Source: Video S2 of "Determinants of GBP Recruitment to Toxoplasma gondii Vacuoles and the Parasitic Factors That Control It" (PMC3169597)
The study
The authors infect mouse cells in culture with T. gondii strains that differ in virulence in mice, and study how mGBP1, a GTPase induced by interferon-gamma (IFN-γ), behaves during infection. Inside a host cell the parasite lives in a membrane-bound parasitophorous vacuole.

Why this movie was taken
It is one of three live recordings made to follow mGBP1 over time in cells infected with the virulent type I strain. Mouse embryonic fibroblasts overexpressing eGFP-mGBP1 (green) were treated with 200 U/ml IFN-γ overnight, then infected with type I T. gondii expressing cytosolic mCherry (red) at 5 to 10 parasites per cell. Live spinning disk confocal imaging at 37°C, single panel. Recording began 90 min after infection, with one image every 45 s, played at 3 frames per second; the file also contains repeated frames. No clock or scale bar is visible in the first and last frames, and no scale is stated.

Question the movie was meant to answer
Where is mGBP1 relative to type I parasites and their vacuoles, and does this arrangement change over time?

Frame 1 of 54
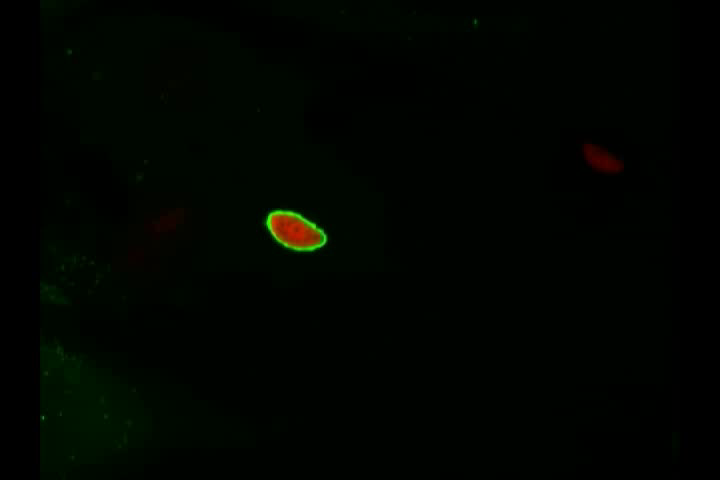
IFN-γ has switched these fibroblasts into a defensive state in which they make immune GTPases, including GBPs and the related IRGs. In other work, these proteins load onto the parasitophorous vacuole membrane, which can then ruffle and break, exposing the parasite to the cytosol. Type I parasites resist this: they secrete kinases and pseudokinases such as ROP18 and ROP5 that disable IRGs, and most of their vacuoles escape coating [PMC3635975]. The experiment asks whether mGBP1 reaches such a vacuole anyway, and whether it stays there.

At 90 min after infection, one parasite is already enclosed by a nearly continuous, tight shell of eGFP-mGBP1, far brighter than the dim cytosol of its host cell, so the protein has been concentrated there before recording began. The shell probably marks the vacuole membrane, but it lies too close to the parasite to separate that membrane from the parasite surface. The parasite is a plump oval, less than twice as long as wide and flatter along one side, and it keeps its cytosolic mCherry, with small dark spots where organelles probably exclude it, so its plasma membrane seems intact. A second, slimmer parasite has no detectable coat, although whether its host cell expresses much eGFP-mGBP1 is unclear. In a neighbouring cell, mGBP1 is diffuse with scattered puncta, probably vesicle-associated or self-assembled pools.

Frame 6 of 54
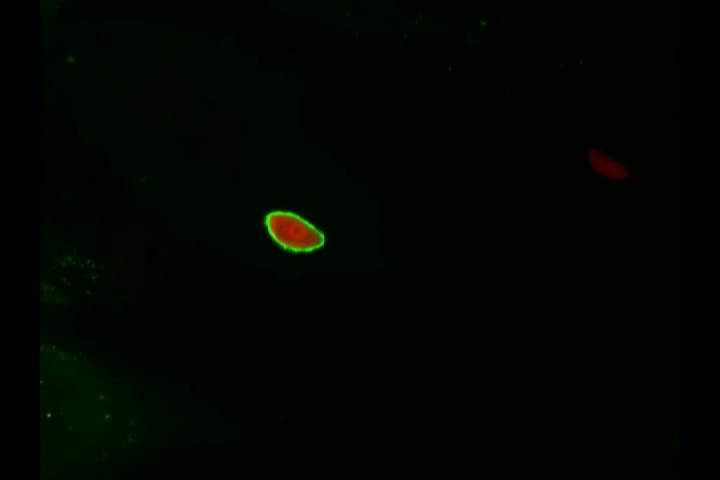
The mGBP1 coat is holding rather than spreading or coming off. Over at most about four minutes, the same parasite stays enclosed by a bright, nearly continuous shell. This could be a stable GTPase assembly or a steady state in which molecules bind and leave at equal rates; brightness alone cannot tell these apart. In other work, GTP-driven self-assembly and a C-terminal lipid anchor help GBPs stay on membranes. The shell's outline becomes slightly more uneven along one side, too little to call membrane ruffling or vesiculation.

The enclosed parasite keeps its shape and its mCherry, so coating has not led to detectable leakage or collapse over this interval. The second parasite still has no visible coat and shifts only a fraction of its length. Gliding tachyzoites cover that distance within seconds, so its host cell is probably carrying it passively. In the neighbouring cells, mGBP1 puncta change position, with no visible delivery to the coated parasite.

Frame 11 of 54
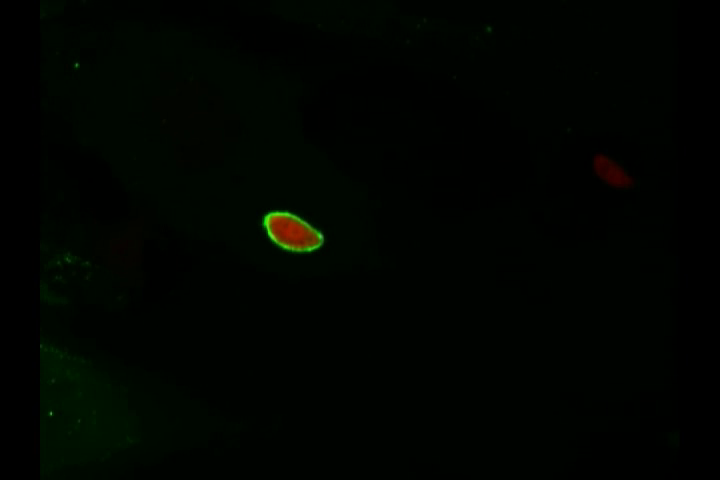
The mGBP1 coat still holds, but it is no longer quite uniform: over at most about four more minutes, a small, brighter focus becomes distinct at the parasite's narrow end and lasts through the last few images. The shell beside it also dips slightly inward. The focus could be local mGBP1 clustering, a small membrane fold that stacks two layers of coat, or a vesicle docked there. A slight focus shift could also make it stand out, so it is not yet evidence of vacuole damage. The unevenness noted earlier along one side has smoothed out, which weakens the case for progressive ruffling.

The coated parasite's mCherry dims by roughly an eighth, but the second parasite's dims by the same proportion, so bleaching or focus is a likelier cause than leakage through a failing plasma membrane. The second parasite still has no clear coat while drifting slightly. Several puncta in the neighbouring cell fade, probably by leaving the optical section, and none is seen joining the coat.

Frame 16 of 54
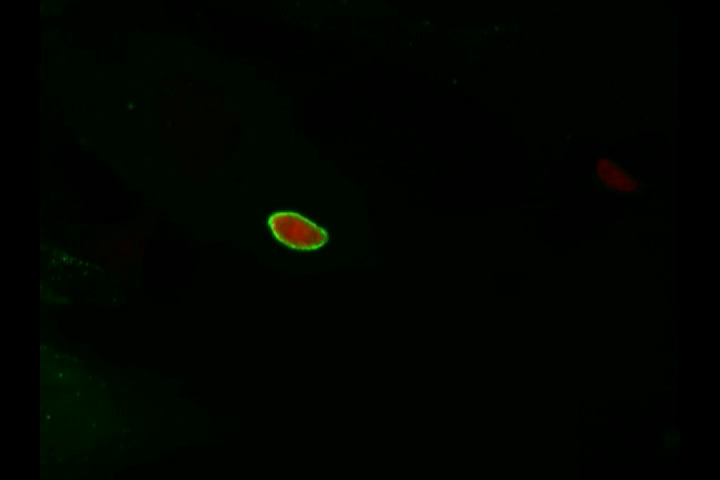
The mGBP1 coat still encloses the parasite, but its contour at the narrow end changes. Over at most about four more minutes, the bright focus there fades, while the slight dip beside it sharpens into a small notch with a blunter tip beyond. Loss of the focus argues against a cluster that keeps growing. The notch could be a fold in the vacuole membrane, or membrane following a bend in the parasite. mCherry also looks dimmer at this tip, so part of the change may come from the parasite tilting through the optical section. There is no gap in the coat and no general loss of mCherry to suggest rupture.

The second parasite begins to gain mGBP1. In the last three images a very faint rim is just detectable along its convex side and at its ends, with roughly twice the signal of the start of the interval, while its mCherry does not brighten. Its host cell therefore does contain eGFP-mGBP1, and this vacuole may be at the start of coating.

In what appears to be the first parasite's host cell, one punctum shifts by most of a parasite length between images, then nearly stops. If it is a single object, that suggests vesicle transport; it does not reach the coat.

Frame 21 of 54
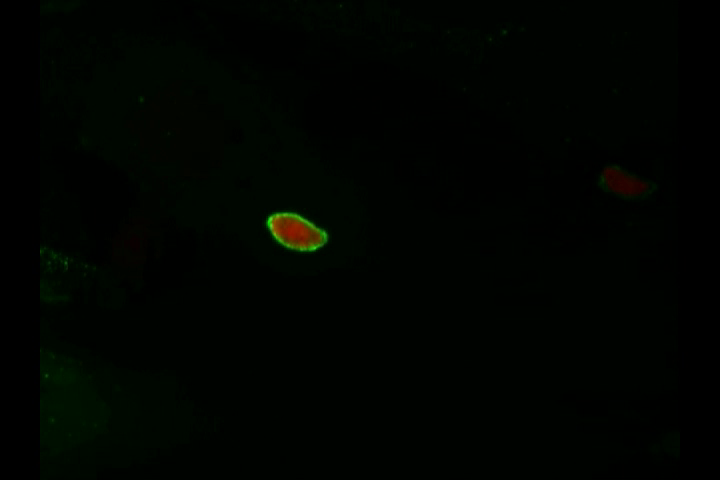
The second parasite is acquiring mGBP1. Over at most about four more minutes, its barely detectable rim becomes a patchy but nearly complete one, almost three times brighter, with most of the gain in the last three images and the strongest signal at its two ends. Its mCherry dims slightly meanwhile, so better focus on the parasite is an unlikely explanation. The rim probably reflects recruitment from a dim cytosolic pool, and the accelerating rise would fit bound molecules favouring further binding; no punctum is seen delivering it. At one end the rim extends past the mCherry, which could mean a looser vacuole membrane there or a parasite tip that excludes mCherry. The two vacuoles are at different stages of coating; the parasites may have invaded at different times, or their vacuoles or host cells may differ.

The first coat persists but looks grainier. Its notch remains and the tip beyond narrows, with little mCherry inside, which favours a lasting local deformation over a passing focus shift. Neither parasite shows an abrupt mCherry loss suggesting rupture.

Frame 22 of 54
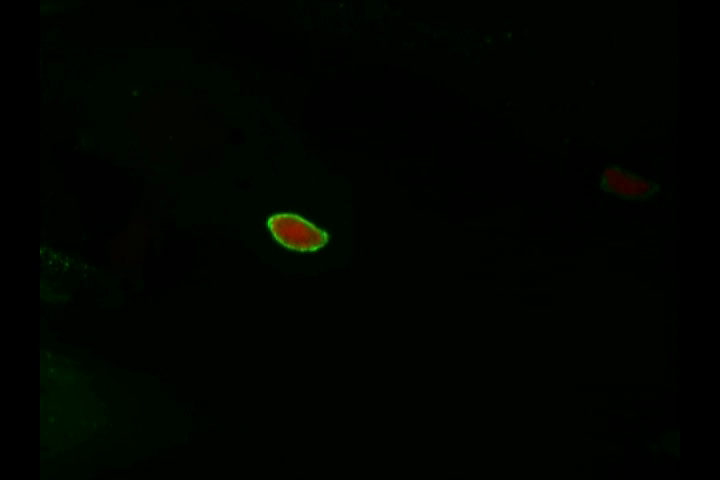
Neither vacuole changes its coating state over this single step of at most 45 s. mGBP1 still forms a closed shell around the first parasite, with the notch and narrow tip in place, which supports a lasting local deformation rather than fast membrane ruffling. The coat remains slightly grainy; with no gap or growing cluster, this may be noise on a dimming signal or mild patchiness, and does not show a coat breaking up.

The second parasite keeps its faint mGBP1 rim, which brightens by only about a twentieth, so the fast gain of the preceding few minutes has slowed, at least over this step. The parasite drifts slightly with its rim, as expected if mGBP1 is bound to its vacuole or another closely apposed membrane.

One punctum, apparently in the first parasite's host cell, moves a small fraction of a parasite length away from the coated vacuole, giving no support for delivery by that punctum. Neither parasite suddenly loses mCherry.

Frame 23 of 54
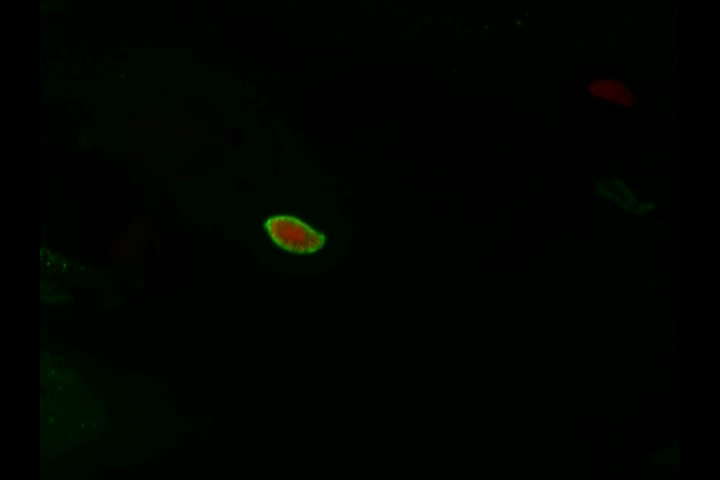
The second parasite appears to have left its mGBP1-coated compartment. Within at most 45 s, an mCherry parasite of similar size and dimness lies about two body lengths away without a detectable mGBP1 rim, while the rim stays near the old site, emptied of mCherry and collapsed into a narrow, wrinkled outline. Its total mGBP1 signal in the section has not fallen, so the protein stays with the shed compartment. Replacement by a different parasite is possible, but would need two coincident events. Sequential colour capture could separate a moving parasite from its coat, but not easily explain the collapse.

This indicates that mGBP1 was bound to a separable host-facing membrane, probably the vacuole membrane, rather than to the parasite surface. The speed and retained mCherry favour active escape by an intact parasite, probably by actin-myosin gliding. Whether coating damaged the vacuole, triggered exit or merely preceded it is unresolved, as is whether the parasite left the host cell.

The first parasite remains enclosed and mCherry-positive; its coat looks broader, probably from a focus shift.

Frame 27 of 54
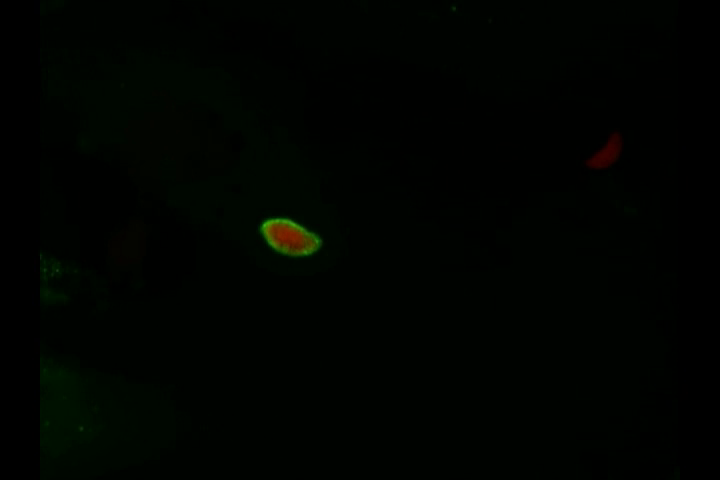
The escaped parasite is still motile and intact. Within at most 45 s it comes back about one and a half body lengths and its long axis turns by about 60 degrees (or about 120, since its ends cannot be told apart between images), stopping just beside its emptied mGBP1 compartment. Tachyzoites often glide along curved paths, so this supports active movement over passive drift. It then stays almost still for about two minutes, as a sharp crescent with its mCherry retained and no new mGBP1 rim. It may be held in host cytosol or paused outside the cell; the frames cannot separate these.

The abandoned mGBP1 structure keeps its collapsed outline at first, then fades steadily until only a trace remains, about three minutes after exit. Over the same time the first coat loses only about a tenth of its brightness, so bleaching or general focus drift cannot easily account for this. mGBP1 may be dissociating, or the empty membrane may be breaking up or sinking out of the section.

The first parasite keeps its closed coat, its notch and its mCherry, so the two coated parasites have had different fates so far.

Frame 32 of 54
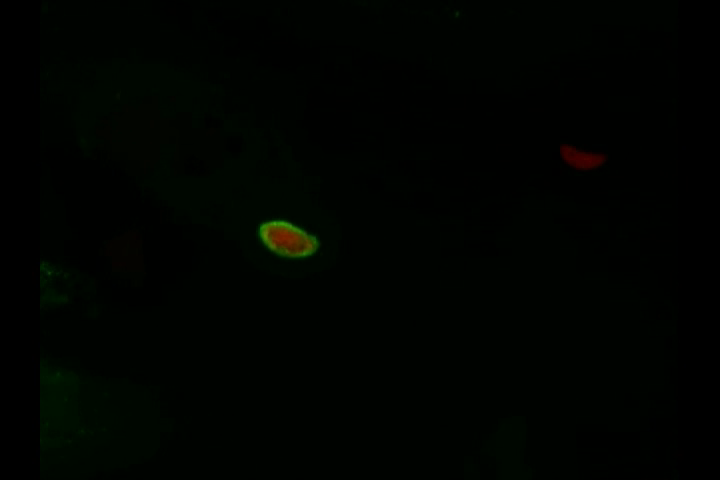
The escaped parasite remains intact and is turning slowly along its own curve. Over at most about four minutes, it shifts roughly half a body length toward the coated parasite and rotates by about 60 degrees, with its convex side outward. Much of the turn occurs in the first and last steps, with little movement between. That geometry resembles circular gliding, but tachyzoites normally cover this distance within seconds, so this may be weak motility, a constrained parasite or passive turning; 45 s sampling could also hide faster movements. It keeps its mCherry and gains no mGBP1 rim, consistent with mGBP1 recognising the vacuole rather than the bare parasite, if it is still in host cytosol.

The last trace of its abandoned mGBP1 compartment disappears early and does not return. The first parasite stays mCherry-positive in a closed coat with its notch. Its shell remains broad and soft-edged, but neighbouring puncta also blur, so defocus is likelier than added mGBP1, and the coat's total signal falls slightly.

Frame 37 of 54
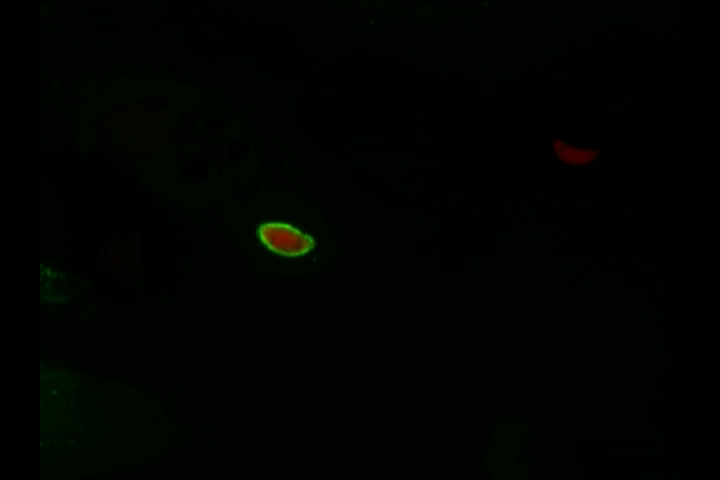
The first vacuole keeps its mGBP1 coat, and the coat resolves again into a thin, closed shell around the parasite. Over at most about four minutes the rim narrows and the eGFP-mGBP1 overlapping the parasite's interior declines, while the outline barely changes. This supports the earlier defocus reading: the section probably grazed the curved coat before and now cuts nearer its middle, so the protein encloses the parasite without visibly entering it. The notch and narrow tip reappear clearly, as expected of a lasting deformation. A faint punctum appears just outside that tip in the last images; it could be passing by, arriving or shed, and no contact with the coat is seen.

The escaped parasite has nearly stopped, shifting only a small fraction of its length. It keeps its crescent shape and mCherry, so stopping does not mean lysis, and it gains no mGBP1 rim. It could be resting between bouts of gliding or be constrained.

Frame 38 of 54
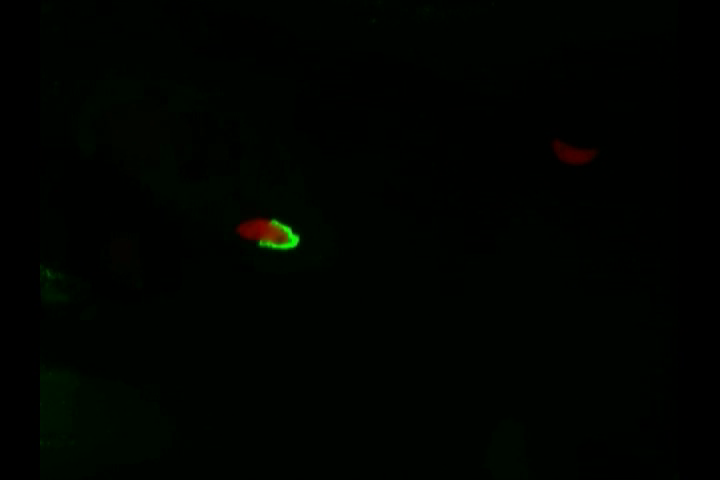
The first parasite is now leaving its mGBP1 coat, caught partway out. Within at most 45 s, its front half projects bare from the blunt end, while mGBP1 remains as an open cup around the rear half. This strengthens the earlier reading that the second parasite escaped from its compartment, and that mGBP1 sits on a separable membrane rather than the parasite surface. The opening lies opposite the notch, so the notch did not mark the exit site.

The cup is shorter and brighter than the closed shell, and its closed end has moved toward the exit. The vacuole membrane has probably opened and retracted, crowding the bound mGBP1, while being partly dragged along. An uncoated membrane could still cover the front half, but the abrupt coat edges favour a breach. Retained mCherry and directed displacement suggest an intact parasite pushing out, probably by actin-myosin motility; whether mGBP1 weakened the membrane remains unresolved.

The other escaped parasite barely moves.

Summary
IFN-γ-primed fibroblasts concentrate mGBP1, probably on the vacuole membrane, around some type I parasites, and both parasites seen coated here left their coats with no obvious lysis. Times assume 45 s per image; no image is an exact repeat. At 90 min after infection, mGBP1 already forms a closed shell around the first parasite, and the shell stays through frame 37 (27 min of recording), with a lasting notch near one end.

The second parasite starts uncoated, shows a barely visible rim by about frame 14 (10 min) and a patchy, nearly complete one by frame 21 (15 min). By frame 23 (16.5 min) a parasite that is probably the same one lies about two body lengths away, bare, beside a collapsed, empty mGBP1 structure that fades within about three minutes. It later turns, pauses and moves again.

At frame 38 (about 28 min) the first parasite projects about half out of an open, brighter mGBP1 cup. One image later only a small mGBP1 cap remains at its rear; it fades but still trails the parasite, which moves on, at the end. As the coat is lost, the host cytosol's mGBP1 signal brightens, then drains almost to background by about frame 50 (37 min), while the neighbouring cell dims far less. The host cell has probably leaked, as would follow if its plasma membrane was breached. Both parasites keep their cytosolic mCherry. Active motility probably drives exit.

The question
The movie answers this for two parasites. mGBP1 surrounds type I parasites closely, as a thin shell outside the mCherry (frames 1, 16 and 22), and does not visibly enter them. The arrangement changes: one vacuole gains a rim (frames 14 to 22), then its parasite appears bare and apart from it (frame 23). The other parasite slips out of its shell (frames 38 and 39) and keeps only a rear cap. This separation shows that mGBP1 is not fixed to the whole parasite surface, and makes the vacuole membrane its likeliest site. Without a membrane marker, that site is inferred. In other work most type I vacuoles avoid Gbp1 [PMC3635975]; two parasites cannot show how common coating or exit is, or whether mGBP1 causes exit.

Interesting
1. Coating time does not predict exit. The second parasite left about six minutes after its rim was first visible; the first stayed at least 27 min in a dense coat. Exit may depend on parasite calcium signalling or membrane damage. Confidence is low, with two parasites. Compare exit rates in mGBP1-deficient cells, and with parasites lacking perforin-like protein PLP1 or egress kinase CDPK3.

2. mGBP1 disappears from the emptied compartment within minutes, while the occupied one stays bright. Emptying alone may not explain this: in companion Video S3, a collapsed coat beside what was probably its parasite stays bright for about 40 min. Confidence is moderate that the signal goes, low on why. Use z-stacks with a vacuole marker such as a GRA protein, plus photobleaching recovery.

3. The cup brightens as the first parasite emerges, yet its total signal in the section falls by about a tenth, which favours crowding over new recruitment. In the next image about two thirds of that signal is gone as the cytosol brightens, so the coat may release mGBP1 into the cytosol. Confidence is moderate for crowding, low for release, since focus and host-cell shape also change. Measure coat and cytosol through depth.

